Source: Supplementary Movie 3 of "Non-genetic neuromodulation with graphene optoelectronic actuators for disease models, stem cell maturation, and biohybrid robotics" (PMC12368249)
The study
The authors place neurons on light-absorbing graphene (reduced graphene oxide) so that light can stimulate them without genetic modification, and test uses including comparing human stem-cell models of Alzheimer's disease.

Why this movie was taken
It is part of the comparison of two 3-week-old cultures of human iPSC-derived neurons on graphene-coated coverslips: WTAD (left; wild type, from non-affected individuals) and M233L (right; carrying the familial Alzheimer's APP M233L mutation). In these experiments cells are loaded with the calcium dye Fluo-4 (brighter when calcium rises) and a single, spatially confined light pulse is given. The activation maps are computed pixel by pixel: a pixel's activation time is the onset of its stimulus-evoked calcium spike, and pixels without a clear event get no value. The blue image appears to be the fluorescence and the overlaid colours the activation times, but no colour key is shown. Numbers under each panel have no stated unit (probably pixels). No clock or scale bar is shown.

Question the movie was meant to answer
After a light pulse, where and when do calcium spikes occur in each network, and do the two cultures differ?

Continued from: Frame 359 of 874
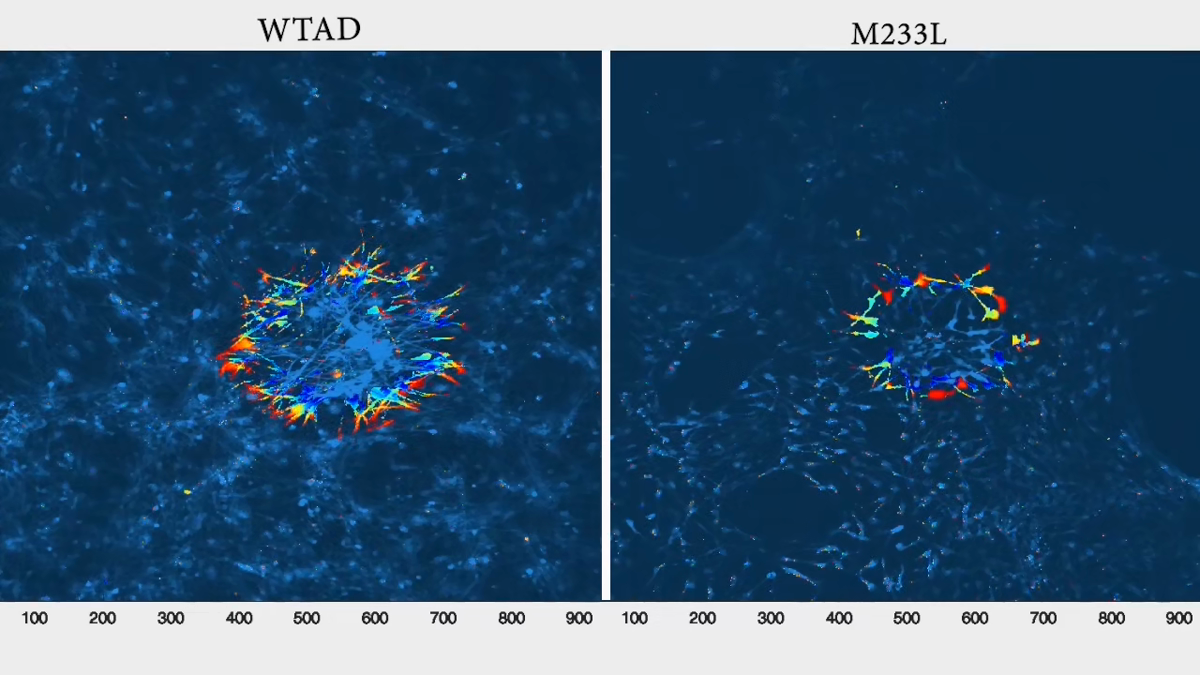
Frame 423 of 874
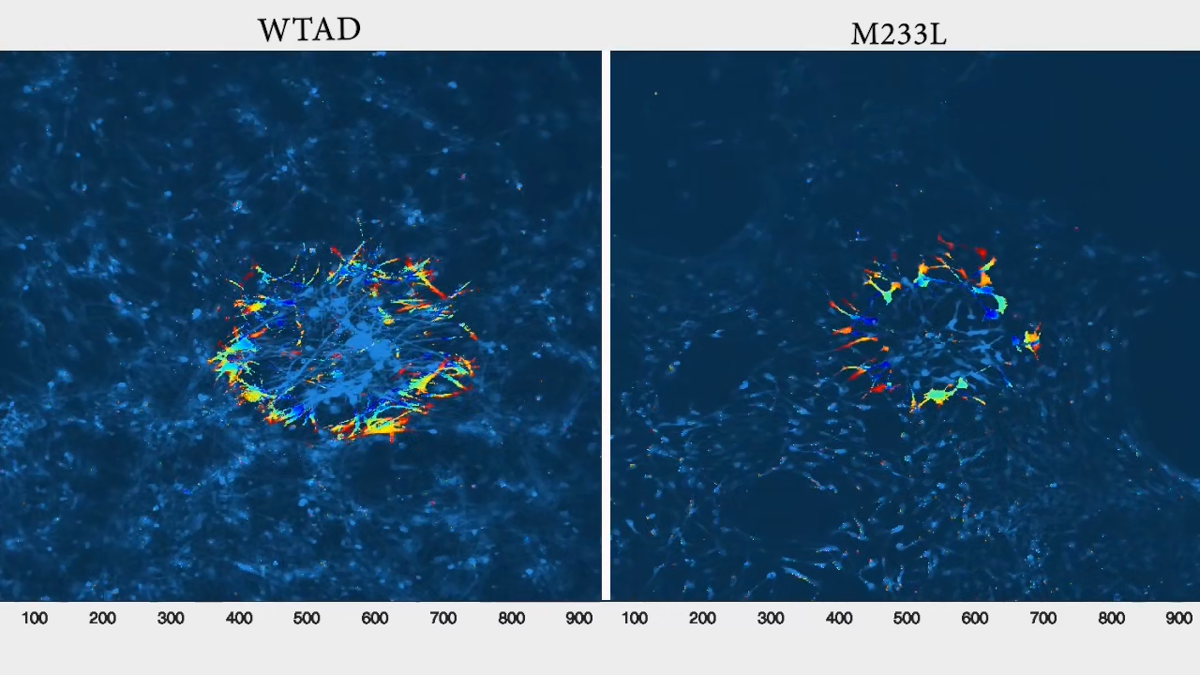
The wave has not died out in either network: it still advances, now mostly as separate cells or small clusters firing in turn. M233L gains reach again after mainly filling gaps. Cells beyond the top of its ring activate first, then several separate spindle-shaped cells or processes light up along its left side, and a cell joins at the right. The lower patch only ages apart from thin extensions at its flanks, and the many cells below stay unmapped, so cell supply alone still cannot explain the limit there.

In WTAD, a cluster at the lower margin activates, widens and then ages, much as the left cluster did before it. A process at the upper right follows, and thin tips creep outward elsewhere. A few processes close to the origin carry recent onsets again without restarting a wave. Most lie where an onset was mapped soon after the pulse, so they are more likely to be refiring, or overlapping a different process, than responding for the first time.

Both persistent distant sites age off the map without recruiting neighbours, so the spread remains local.

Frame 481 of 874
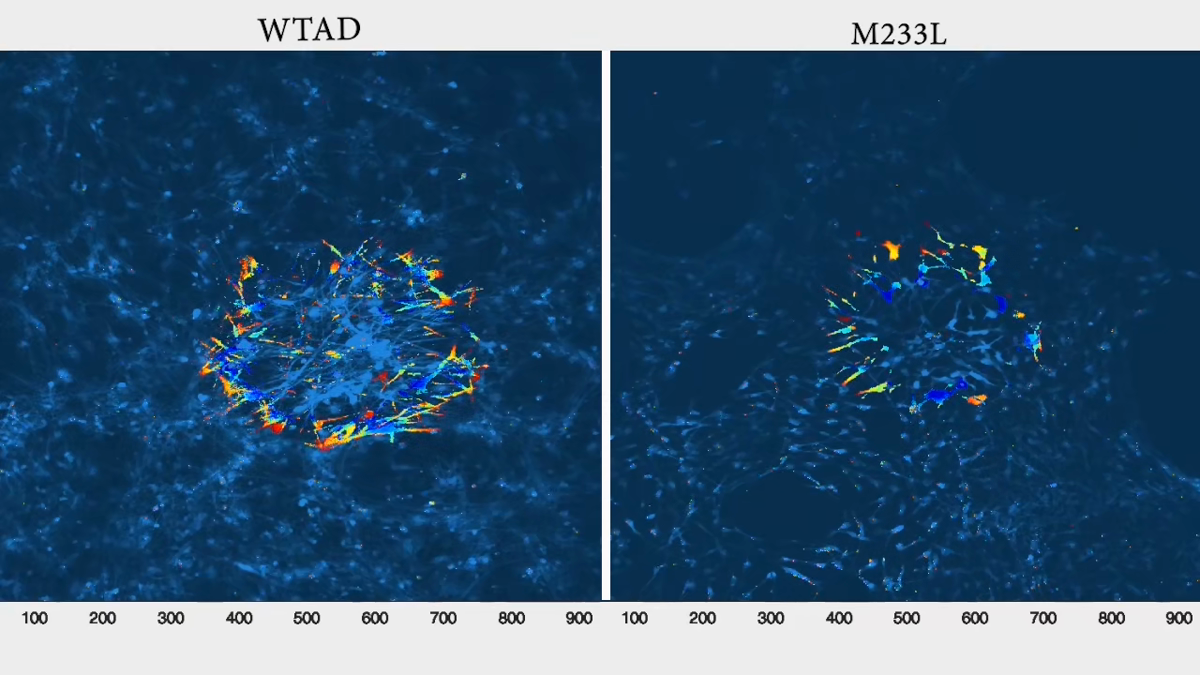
Both networks keep recruiting small groups of cells at the edge, most of them early in this interval. In WTAD, a cluster at the upper left activates, fills in and ages. Thin processes also extend the left, lower and right margins, and then the outline nearly holds while a lower-left patch and a site inside the older zone join late. The interior onsets fall mostly where cells were mapped before and restart no outward wave, so refiring is likelier there than slow first responses.

In M233L, a cell above the ring starts as a spot and swells to cell size. Another cell joins beside the lower patch, and a small site partly bridges the gap toward the right-hand process. The spindle-shaped cells on the left mostly age without recruiting neighbours, and the cells farther below remain unmapped. A cell's firing therefore does not reliably recruit its neighbour, which suits weak coupling or a messenger near threshold.

The two separate cultures slow together late on. Mapped ages keep advancing at a steady pace, so uneven map timing does not explain this; coincidence, or small changes hidden by video compression, is likelier.

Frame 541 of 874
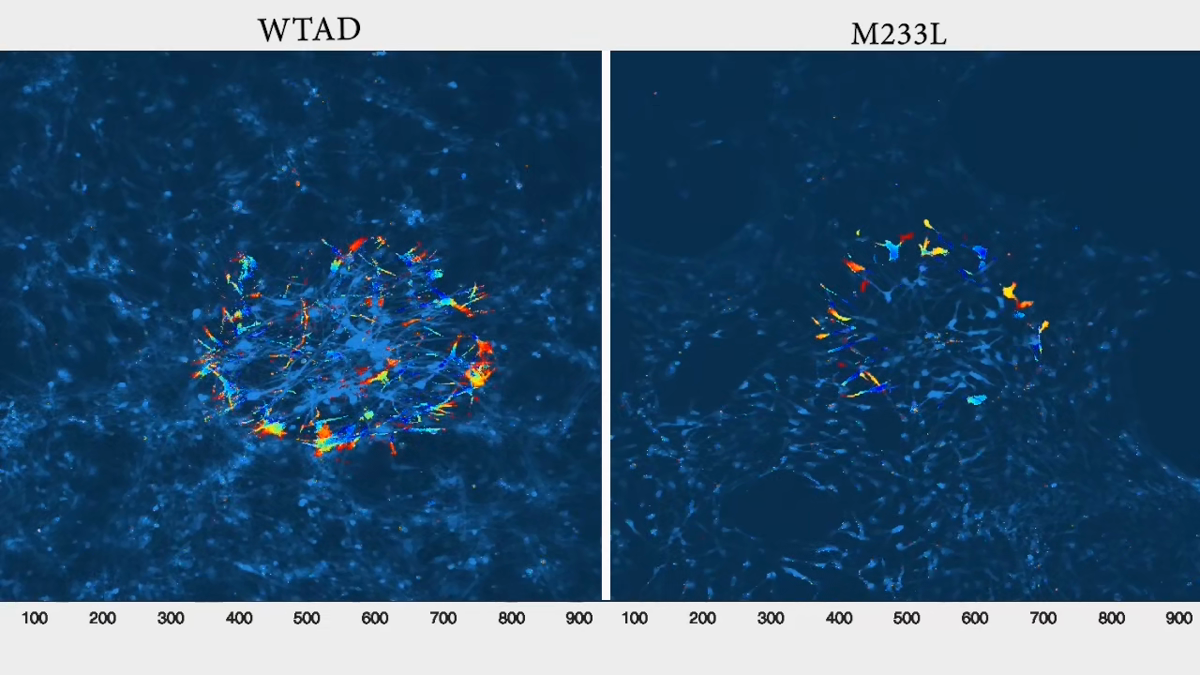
Both networks keep firing cell by cell, but M233L's response has become lopsided. Its recent onsets now form an arc of separate cells across the top and both sides: a cell above the ring and neighbours on the upper right activate and fill in first, followed by cells on the left. The lower patch mostly ages off the map, and the many cells farther beneath it remain unmapped. Their Fluo-4 shows no general rise either, so most are truly not responding rather than being missed by the map. Spread is therefore continuing where cells are sparser and stopping where they are plentiful, so local excitability, coupling or an unevenly distributed messenger, perhaps biased by fluid flow, probably matters more than cell supply.

WTAD recruits a cluster at its right margin, which starts small and swells into a broad patch. Cells at the lower margin and a process at the top follow. Inside its older zone, more thin processes now carry recent onsets, with no second outward wave. Nearly all of those close to the origin were already mapped soon after the pulse, so they are probably refiring, although overlapping neurites could produce the same pattern.

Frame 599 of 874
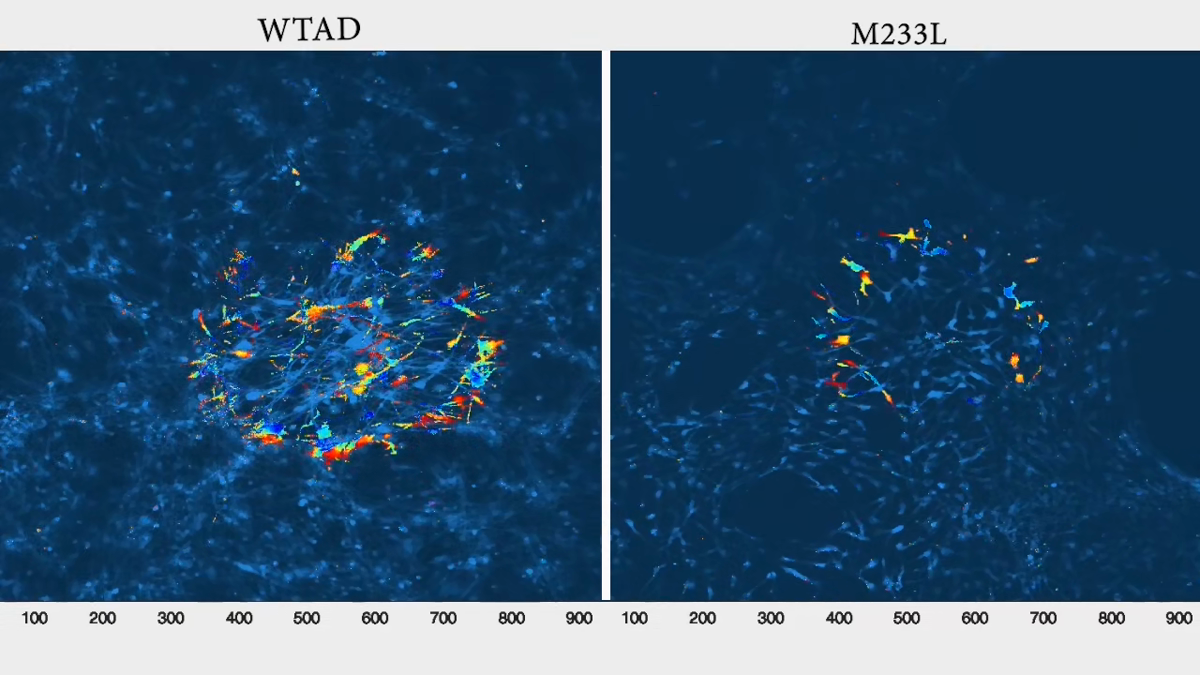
WTAD now fires strongly behind its front for a second time, while both networks add cells along the front rather than far beyond it. Inside WTAD's older zone, an elongated cell or bundle of processes activates as scattered spots, fills in, and then extends along a process toward the centre. Two compact cell-body-like sites nearby also activate and then age. All of these lie where onsets were mapped soon after the pulse, so they are probably refiring rather than responding late for the first time; overlapping cells remain possible. They form a local cluster of repeat events, and no second outward wave follows. Onset creeping along one structure would suit a slow intracellular calcium wave better than a single action potential.

WTAD's main outward gain is at its lower margin, where neighbouring sites join into a band, with a lower-right group following late; its right cluster mostly ages.

In M233L, two cells below the right-hand arc activate in turn, and others join on the left and at the top, but the ring hardly widens. Its former lower patch leaves the map and cells beneath stay unmapped, so recruitment remains selective rather than simply following cell density.

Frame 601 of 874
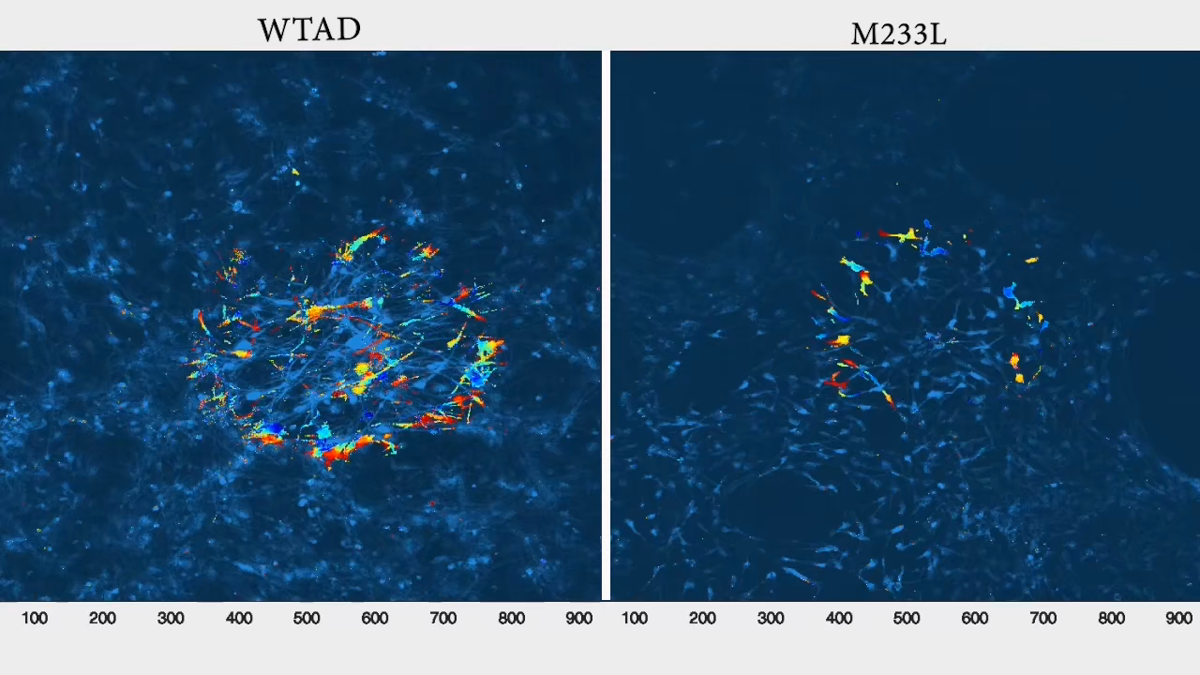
Neither network recruits a clear new group of cells over these two frames, and both response outlines hold. Thin processes near WTAD's centre look slightly more complete and some of the oldest onsets thin out, but fine detail across the whole picture is redrawn at the same moment by the video compression, so neither change can be read as cells firing or recovering just now.

The Fluo-4 signal is more informative. In cells that fired early and have left the map it remains above its level before the pulse but has clearly dimmed since first becoming visible, more completely in M233L than in WTAD. Calcium is therefore probably recovering slowly behind both fronts.

WTAD's elongated structure and compact cell-body-like sites keep their extent, so these repeat events have not visibly passed activity to neighbours. WTAD's lower band and M233L's separate side cells hold too, and the cells beneath M233L's ring remain unmapped.

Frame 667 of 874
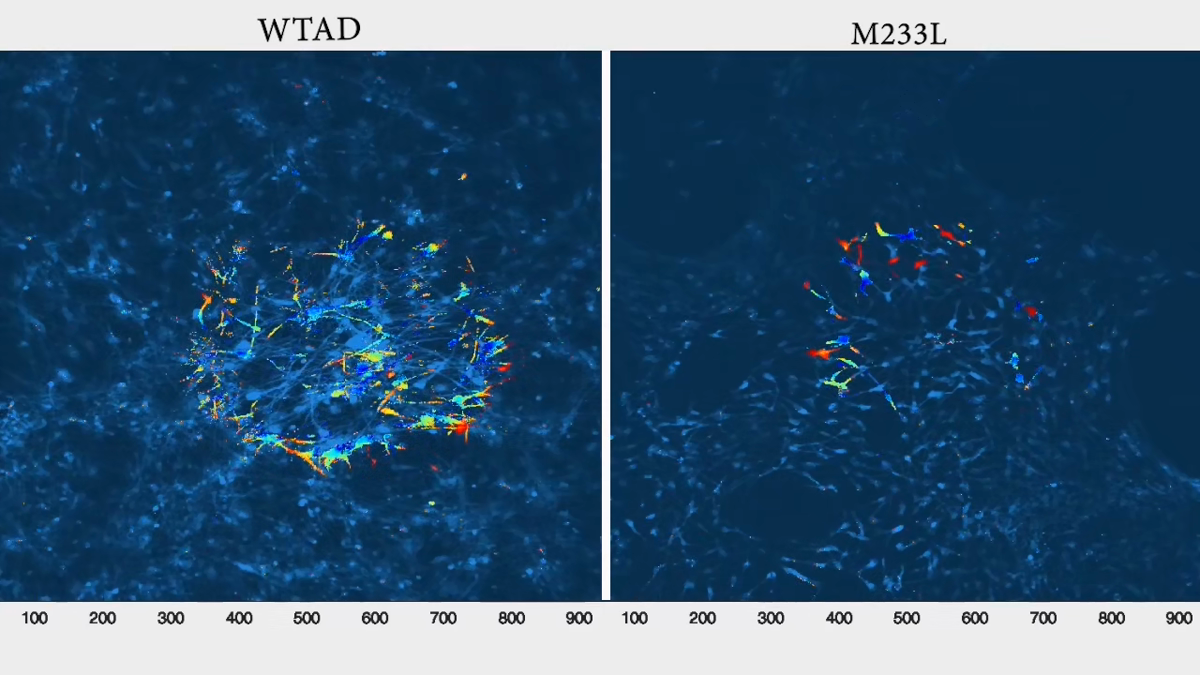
The wave still recruits cells, but WTAD is increasingly aging while M233L gains a late burst. Late in the interval, several separate M233L cells across the top activate within a short time of each other, some just inside the earlier arc. Such close timing across gaps suggests a shared messenger or unseen connections more than strict one-by-one relay. The inner cells are probably mostly slow responders, though refiring remains possible. A left-side cell and, last, one on the right also join; the dense cells below stay unmapped.

In WTAD, a thin process extends from the lower band, a curved process activates at the upper left, and a lower-right cluster then widens slightly. Near the centre a bent, V-shaped process and a compact site activate and age where cells were mapped before, so they too are probably refiring, and neither starts a second wave. A straight, right-angled outline beside them is more likely an imaging or analysis artefact than a neurite.

A distant WTAD spot below the band and another at the upper right each persist and age, so they are probably real calcium events, but neither visibly recruits neighbours.

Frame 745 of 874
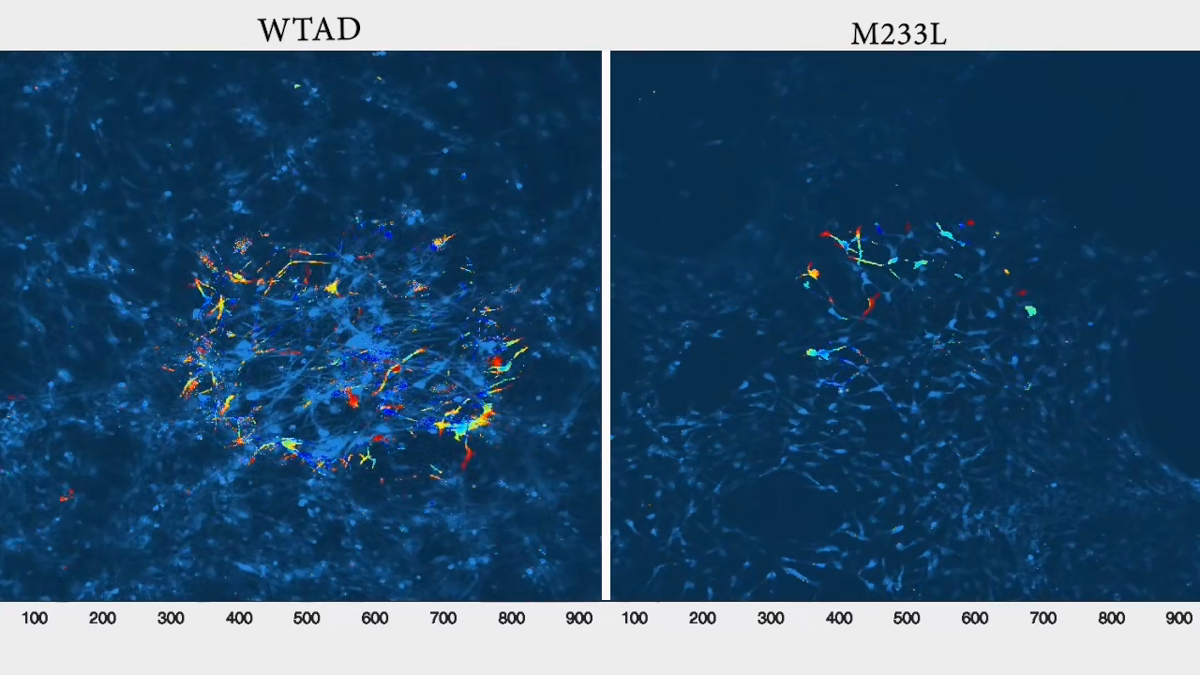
Neither network is widening much as a whole: WTAD recruits mostly within or along its existing ring, while M233L pauses and then adds a few scattered cells. In WTAD, the lower-right cluster broadens first and ages, and a process below it activates last. Processes along the upper left fill in as a broken arc, while the lower band largely ages off the map.

Inside WTAD's older zone, a compact cell near the top activates, then onset appears to creep along a thin process nearer the centre, and a cell-body-like site beside it swells from a spot. All three lie where onsets were mapped much earlier, so they are probably refiring rather than responding late. The creeping onset again suits a slow calcium wave within one cell, and none restarts outward spread.

M233L's top burst ages in step, confirming nearly shared timing, yet no broad second burst follows. A left-side cell joins midway; small sites at the top and right join late, and an inner process activates again, M233L's clearest sign of refiring. The dense cells below remain unmapped, so recruitment is still selective. A new far-left WTAD site recruits no visible neighbours.

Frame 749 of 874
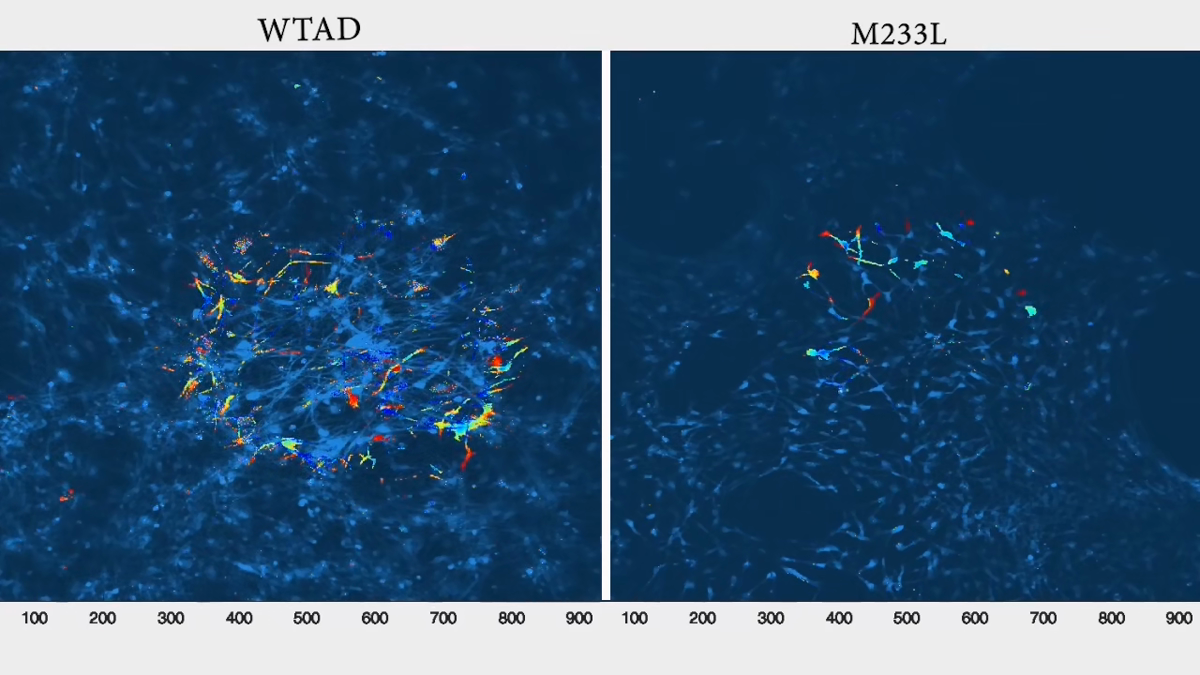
Neither network recruits a clear new group of cells over these four frames, so WTAD's broken ring and M233L's scattered arc keep their extent. In WTAD, the most recently active sites (the process below the lower-right cluster, the cell-body-like site near the centre and the compact site at the right margin) hold their shape without visibly passing activity to neighbours. Some of the oldest onsets thin out along the ring, but this coincides partly with a redraw of the whole picture by the video compression and need not be aging.

Fluo-4 now separates the two cultures. Among cells that fired soon after the pulse, M233L has lost most of its extra signal, whereas WTAD keeps about half. Calcium therefore seems to recover more fully in M233L, although display scaling and the denser WTAD culture limit the comparison.

In M233L, the cells that joined late at the top, left and right stay isolated, and the dense cells below remain unmapped. Slow, intermittent recruitment would give such a pause, so it does not show that either response has ended.

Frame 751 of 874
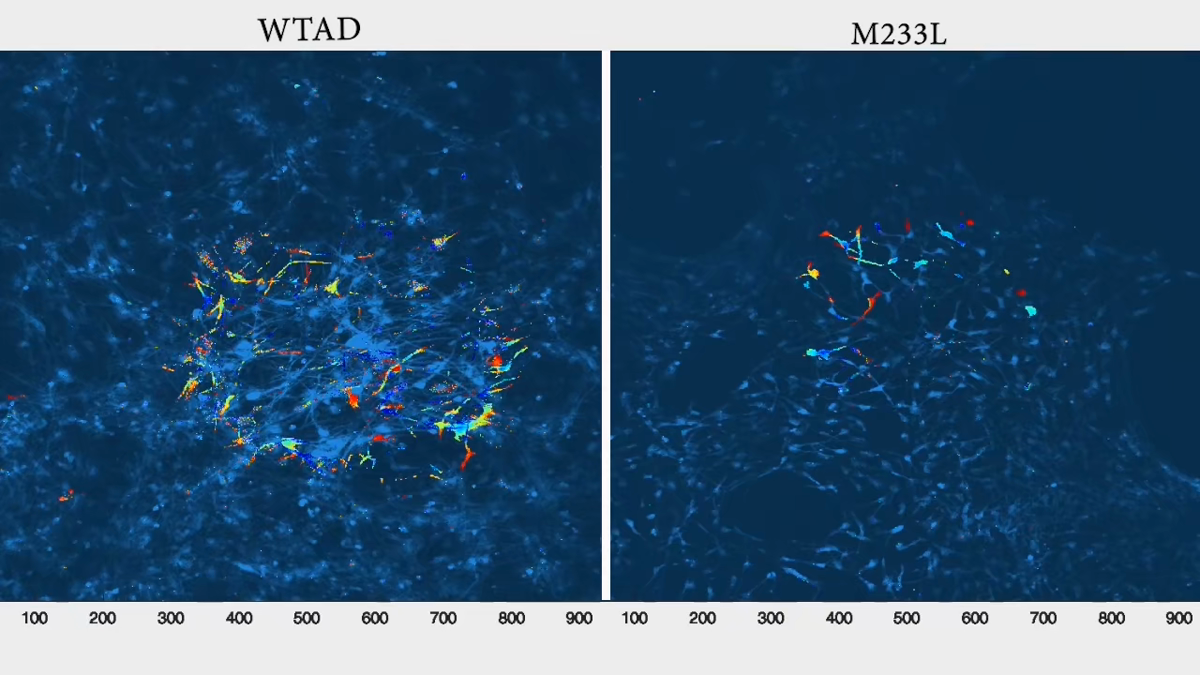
Neither network recruits a clear new group of cells over these two frames, so the pause continues and both outlines hold. In WTAD, the process below the lower-right cluster, the cell-body-like site near the centre and the compact site at the right margin keep their extent, so none has visibly passed activity to its neighbours. In M233L, the scattered late cells stay isolated and the dense cells below remain unmapped.

WTAD's far-left and lower-left sites both persist, which favours real calcium events over noise. Tiny spots near the top edge change, and old onsets beside M233L's lower-left cell thin out, but the video compression redraws the picture at this moment, so neither change can be assigned to the cells. The interval is too short to tell a lull in cell-by-cell recruitment from the end of spread.

